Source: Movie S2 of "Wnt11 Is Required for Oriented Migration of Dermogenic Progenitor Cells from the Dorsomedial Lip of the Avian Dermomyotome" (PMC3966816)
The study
The authors label or manipulate cells of the dorsomedial lip (DML) of the dermomyotome, the epithelial part of the somite, in chicken embryos by in ovo electroporation, and ask what Wnt11 does in the development of these cells.

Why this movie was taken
It is the second control example, with a plasmid expressing EGFP only and no interference with Wnt11. The DML was electroporated at about stage HH14-17. About 24 h later a transverse slice (175 µm thick, about HH20) was put in culture at 37°C and 5% CO2 and filmed by confocal microscopy with a 10x lens. Green is EGFP, marking the transfected cells and their descendants; grey is the transmitted-light image of the slice. Single panel. The methods give one image every 10 min for up to 10 h; the exact duration of this movie is not stated, and no clock or scale bar is visible in the frames supplied.

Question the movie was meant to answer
What do EGFP-labelled DML cells do over several hours in an otherwise unmanipulated slice, and do they change position?

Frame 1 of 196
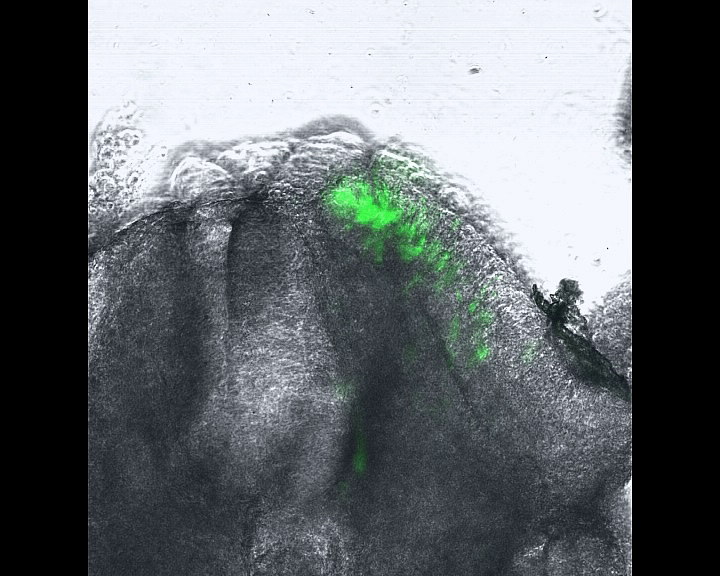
The dorsomedial lip (DML) is the growing medial edge of the dermomyotome, lying between the dorsal neural tube and the surface ectoderm. From other work, DML cells divide and feed both the dermomyotome sheet and the myotome beneath it. The dermomyotome later loses its epithelial organisation and releases mesenchymal cells that build the dermis of the back. Wnts from the dorsal neural tube help maintain the lip, which itself expresses Wnt11. Because these cells carry only EGFP, the movie asks how the lineage behaves when Wnt11 is left alone.

About a day after electroporation, the labelled population already extends beyond the lip. EGFP is strongest in a dense mass beside the dorsal neural tube, where DML cells and close descendants probably remain packed together. From there, labelled cells form a thinning trail laterally under the ectoderm, ending in separate small groups. This fits descendants having left the lip before filming, although some lateral cells may have been electroporated in place. Many look elongated across the sheet, as epithelial cells would, but single-cell shape is uncertain at 10x in a thick slice. Faint EGFP along the ventral neural tube probably marks off-target cells, perhaps neural or crest-derived. Movement cannot be judged yet.

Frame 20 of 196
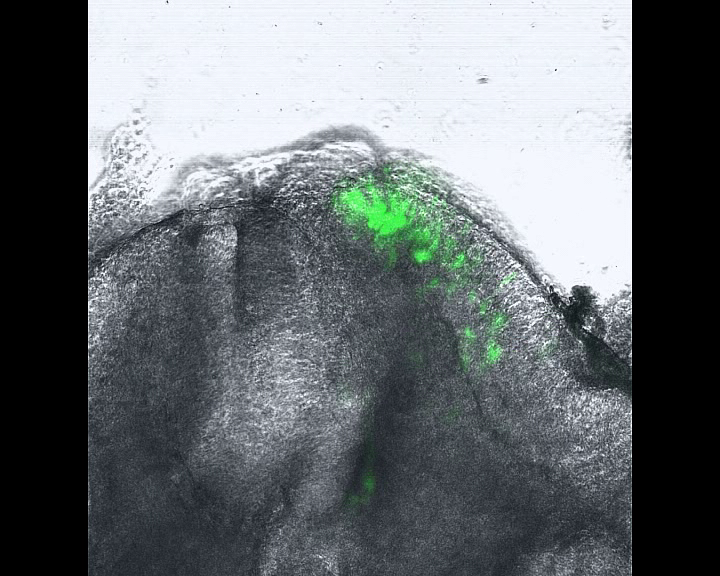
The DML population mostly holds its position during this interval. The neural tube, ectoderm and labelled cells all shift the same way by similar amounts, and so do specks outside the tissue, so most of the apparent displacement is a shift of the whole field, not cell movement. The dense group beside the dorsal neural tube stays compact and keeps roughly the same spacing from the lateral groups, showing no mass departure from the lip.

The clearer change is in the trail, where EGFP that formed a diffuse, streaky band now resolves into separate compact spots. Lateral descendants may be rounding up and loosening from the sheet, an early step toward mesenchyme, but a change of focus would look similar. One labelled cell or small group just under the ectoderm becomes brighter, so it may have moved into the focal plane or toward the prospective dermis.

The off-target cells beside the ventral neural tube appear somewhat more ventral than drift alone explains, a possible sign of migration, though tissue deformation could also contribute.

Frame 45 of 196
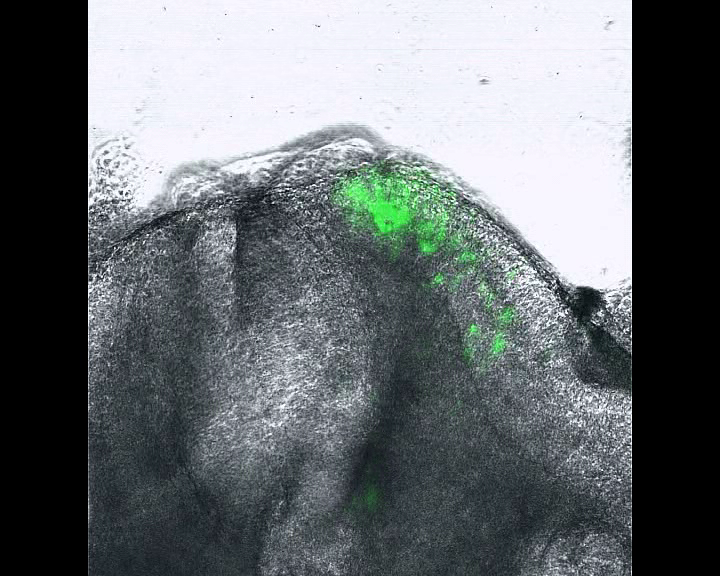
The labelled DML lineage is beginning to fill the space between the lip and the surface ectoderm, while its main mass stays beside the dorsal neural tube. EGFP gradually becomes stronger and more speckled just under the dorsal ectoderm, where dermal mesenchyme is expected to form. Some descendants may be leaving the dorsal side of the epithelium, but cells rising into focus could look the same, and no single cell can be followed across.

The lateral groups keep their arrangement and shift slightly outward and dorsally, much as the nearby ectoderm does, so tissue deformation carries most of that movement. This stable pattern weakens the earlier suggestion that they are loosening from the sheet. The bright group next to the main mass moves dorsally further than they do, making it a better candidate for active displacement.

The off-target cells beside the ventral neural tube shift ventrally, opposite to the lateral groups. That supports migration, though they also dim and may be leaving focus.

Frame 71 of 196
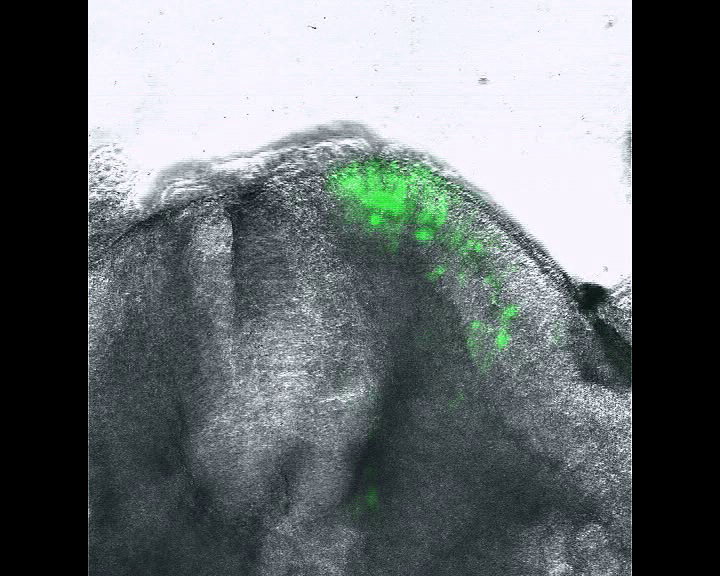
The DML lineage keeps filling the space beneath the dorsal ectoderm, where dermal mesenchyme is expected to form, while most of it stays massed beside the dorsal neural tube. Strong EGFP now reaches almost to the ectoderm, and the build-up is gradual. Dorsal movement of descendants would explain this, but so would rising EGFP per cell or labelled cells coming into focus.

The compact group at the mass's ventrolateral edge and small groups in the near trail move dorsally somewhat further than the ectoderm, which supports active displacement. The distal lateral groups again follow the surrounding tissue. As the neural tube and the lateral ectoderm drift slightly apart, the slice is probably spreading or deforming, so only movement beyond that counts. The near trail also shows more small labelled spots, perhaps dispersing or dividing cells, though no division can be resolved.

The off-target cells beside the ventral neural tube barely move and remain visible, so the earlier suggestion of migration is weakened.

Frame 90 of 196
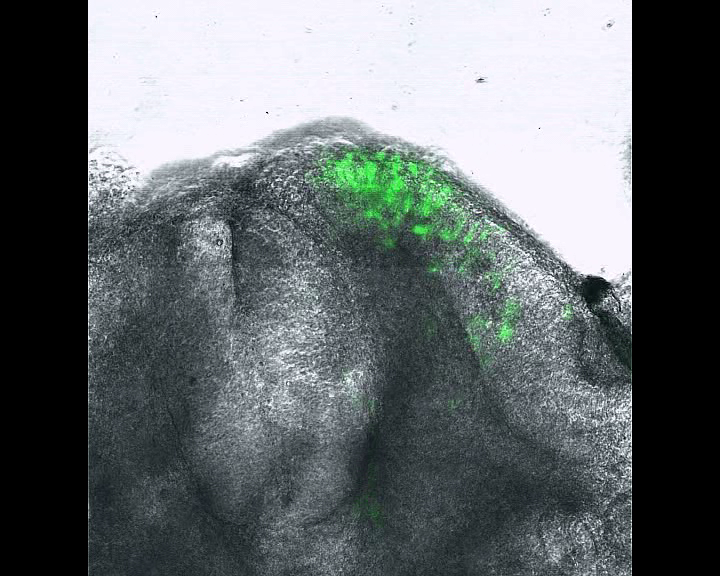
The dorsal part of the labelled DML population now looks like many separate cells rather than one solid block, but this probably reports a new focal level more than cells loosening. The change comes in two sudden steps between successive images, one at the start of the interval and a larger one at its end. Each time, the texture of the unlabelled tissue changes with the label, and at the second step the off-target cells change too. The plane may now cut through labelled cells that were already spaced apart. In other avian work the dermomyotome sheet passes through a compact intermediate state before releasing dermal cells (PMC4730126), so some loosening is plausible, but it is not shown. Deeper label stays denser and partly streaked.

The mass keeps its place beside the dorsal neural tube. Between the two steps its dorsal margin rises slightly more than the ectoderm above it. Most of the apparent advance of its medial edge toward the midline comes within the final step, so it cannot be counted as migration.

The compact ventrolateral group now moves dorsally little further than the surrounding tissue, weakening the earlier case for its active displacement. Labelled spots in the near trail still lie closer to the ectoderm, but individual cells cannot be matched.

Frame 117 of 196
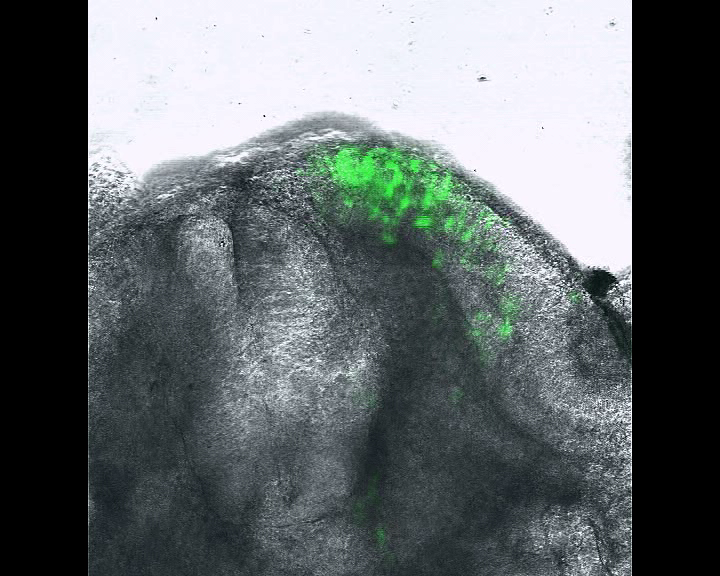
The DML lineage remains beside the dorsal neural tube, and its medial edge begins to shift over the tube's shoulder along with its neighbours, not through them. Faint label medial to the main mass strengthens steadily and its edge advances a little toward the midline. The unlabelled mesenchyme just ahead moves medially by about the same small amount, while the neural tube does not. The dorsal mesenchyme is therefore probably sliding over the tube as a layer, carrying labelled descendants with it. A few cells could also be migrating or brightening within it.

The dorsal mass stays speckled laterally, but its medial part becomes brighter and more continuous. Closer packing, rising EGFP or focus could explain that, so the speckling does not prove loss of epithelial contact.

The trail mostly moves dorsally with the surrounding tissue, while the paired lateral groups dim. The outermost small group moves gradually closer to the ectoderm, a modest sign of active displacement.

The clearest migration is among the off-target cells. They stretch into a strand along the ventral neural tube, and one elongated cell or small group separates and moves ventrally past the tube's lower edge while the tube and the tissue below it, probably notochord, stay nearly still. This gradual separation is hard to explain by focus. Neural crest cells on their ventral route would behave this way, but the identity of these cells is unknown.

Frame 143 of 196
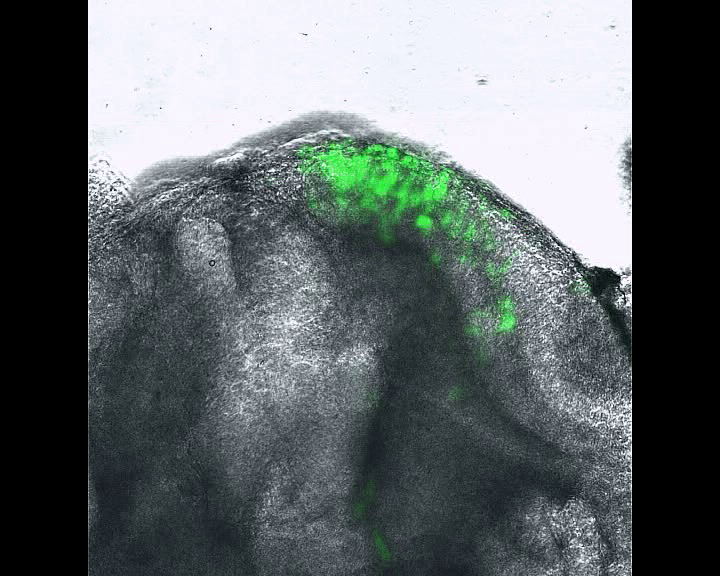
Descendants of the DML extend further medially just beneath the dorsal ectoderm and now lie over the shoulder of the neural tube, probably as part of the dorsal mesenchyme. The faint spots at the medial edge become a bright, speckled front that gradually advances toward the midline. The neural tube barely moves, so the whole slice is not simply drifting. However, the unlabelled mesenchyme ahead of the front and the labelled cells behind it move medially by about two thirds as much or more. Most of the advance is therefore a shared movement of the dorsal tissue, and only a small part could be labelled cells outrunning their neighbours or brightening.

Small labelled spots in the near trail now also lie directly under the ectoderm, consistent with dorsal dispersal, although single cells cannot be linked. The compact ventrolateral group becomes brighter and more rounded almost where it was, further weakening the case for its active displacement. Of the paired lateral groups, the outer brightens and shifts dorsally while the inner blurs, probably partly from focus.

The off-target cell or group that had separated becomes clearly elongated. It moves further ventrally during the first half of the interval, beside stationary tissue, and then stops, which supports a bout of migration.

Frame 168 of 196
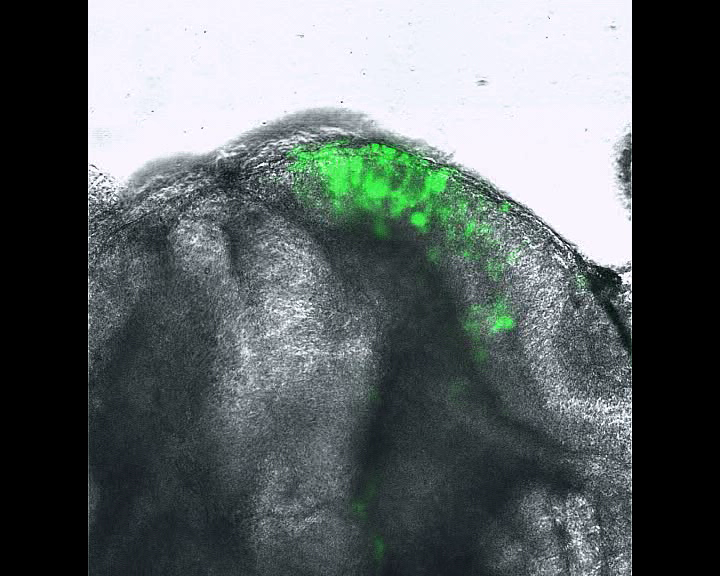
The DML descendants keep edging toward the dorsal midline, mostly because the dorsal tissue as a whole shifts that way. The labelled front under the ectoderm now lies well over the neural tube. The unlabelled mesenchyme ahead of it moves medially nearly as far, the labelled mass a little less, and the neural tube by only about a third. The mesenchyme thus appears to slide across the top of the tube with labelled and unlabelled cells together. Active spreading of the labelled cells beyond their neighbours is small at most, and brightening at the tip could account for it.

Most of the lineage stays beside the neural tube. The mass resolves into rounded clumps and streaks running between the ectoderm and the deeper tissue, separated by dark gaps. These streaks could be cells still elongated like an epithelium, so the population may mix epithelial and loosened cells. Focus may contribute.

Of the lateral groups, the outer loses its dorsal extension and becomes compact slightly more ventrally, reversing its earlier dorsal shift. The most ventral off-target cell or group shortens and rounds while holding the position it had reached, so its migration has paused without being reversed.

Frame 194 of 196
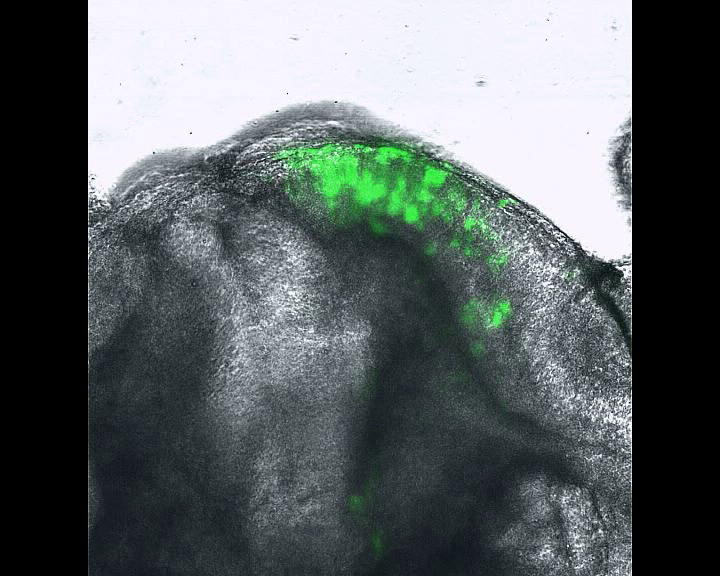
The DML descendants end the movie still concentrated beside the neural tube, with their dorsal margin drawn out into a thin layer under the ectoderm that overlies the dorsal neural tube. This layer's medial tip creeps further toward the midline, but the unlabelled mesenchyme ahead of it moves most of that distance too, and the upper neural tube now drifts the same way by more than half as much, leaving only a small active component. The layer runs parallel to the ectoderm, while deeper label stays in clumps and streaks running away from it. This would fit loosened cells, probably future dermis, spreading above cells that are still partly epithelial, though tissue flattening or focus could contribute and no marker shows their fate.

The lateral groups mostly move with the surrounding tissue. The inner one becomes clearer again, so its earlier blurring was probably focal. The off-target cells show little net movement in this interval and stay at the ventral position reached earlier.

Overall, this control slice shows the dorsal mesenchyme, labelled and unlabelled, shifting gradually over the neural tube, with no mass departure of the DML lineage.

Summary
The DML is the growing medial edge of the dermomyotome. From other work, it feeds the dermomyotome sheet and the myotome, and the dermomyotome later releases mesenchyme that forms the dermis of the back. At frame 1, EGFP-labelled cells form a dense mass beside the dorsal neural tube, with a thinning trail laterally. Some descendants had therefore probably left the lip before filming. Early on the whole field shifts; then, to frame 71, label strengthens beneath the dorsal ectoderm. At frames 72 and 90 the mass abruptly looks more like separate spots, mainly because the focal level changes. From then to frame 194 its medial margin shifts over the neural tube and forms a thin layer under the ectoderm, together with the unlabelled mesenchyme ahead of it. The deeper label stays in clumps and streaks, and the lateral groups mostly move with the tissue. Between about frames 97 and 130 an off-target cell or small group migrates ventrally past the neural tube.

Each acquired image fills about three playback frames, giving roughly 65 images. At 10 min each that is about 10 to 11 h, close to the stated 10 h, so 20 frames are a little over an hour.

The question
Partly answered. In this slice, labelled cells change position as a population: they come to lie against the ectoderm and over the dorsal neural tube, while most stay beside it. Frames 45, 91, 143 and 194 show this best. From frame 91 to 194 the gap between the medial margin and the neural tube lumen shrinks by about a third, so uniform slice drift cannot explain it. But unlabelled mesenchyme ahead of the margin makes most of the same movement, so this is largely a shared tissue shift, with at most a small lead by labelled cells. Rising EGFP and focal change could exaggerate that lead. No DML cell can be followed reliably, so migration, division and passive transport are not separated. Dermal fate is not shown, and a single control cannot reveal what Wnt11 does.

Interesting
1. Labelled and unlabelled dorsal mesenchyme slide medially over a more slowly moving neural tube (frames 91 to 194), while the distal lateral groups follow their own tissue. Collective migration, growth pushing from the side, or relaxation of the cut slice could cause this. Fairly sure of the shared movement, unsure of the cause. Test: label all nuclei sparsely, track labelled and unlabelled cells in 3D, and compare slices with intact embryos and with blocked division.

2. By frame 194 the label beneath the ectoderm runs parallel to it, while deeper streaks run away from it. Loosened cells may overlie still-epithelial ones. In other avian work, dermal progenitors lose N-cadherin while muscle progenitors keep it (PMC4730126). Low to moderate confidence, because focus changes. Test: fix slices at successive times and stain for N-cadherin, laminin, Pax3 and a dermal marker such as Dermo1.

3. A bright, compact group at the ventrolateral edge of the mass can be followed from about frame 20 to the end. It becomes rounder by about frame 130 and stays so for roughly 3 h, too long for one rounded mitotic cell, and it does not visibly fragment. It may be a small cluster of cells, perhaps myotome-bound. Low confidence in identity. Test: high-magnification imaging, then staining for phospho-histone H3, cleaved caspase-3 and myogenic markers.

4. One off-target cell or small group leaves a strand beside the ventral neural tube and moves ventrally for about 2 h, then stops. Neural crest is a reasonable guess. Moderately sure of the movement. Test: stain for HNK-1 or Sox10 after filming.

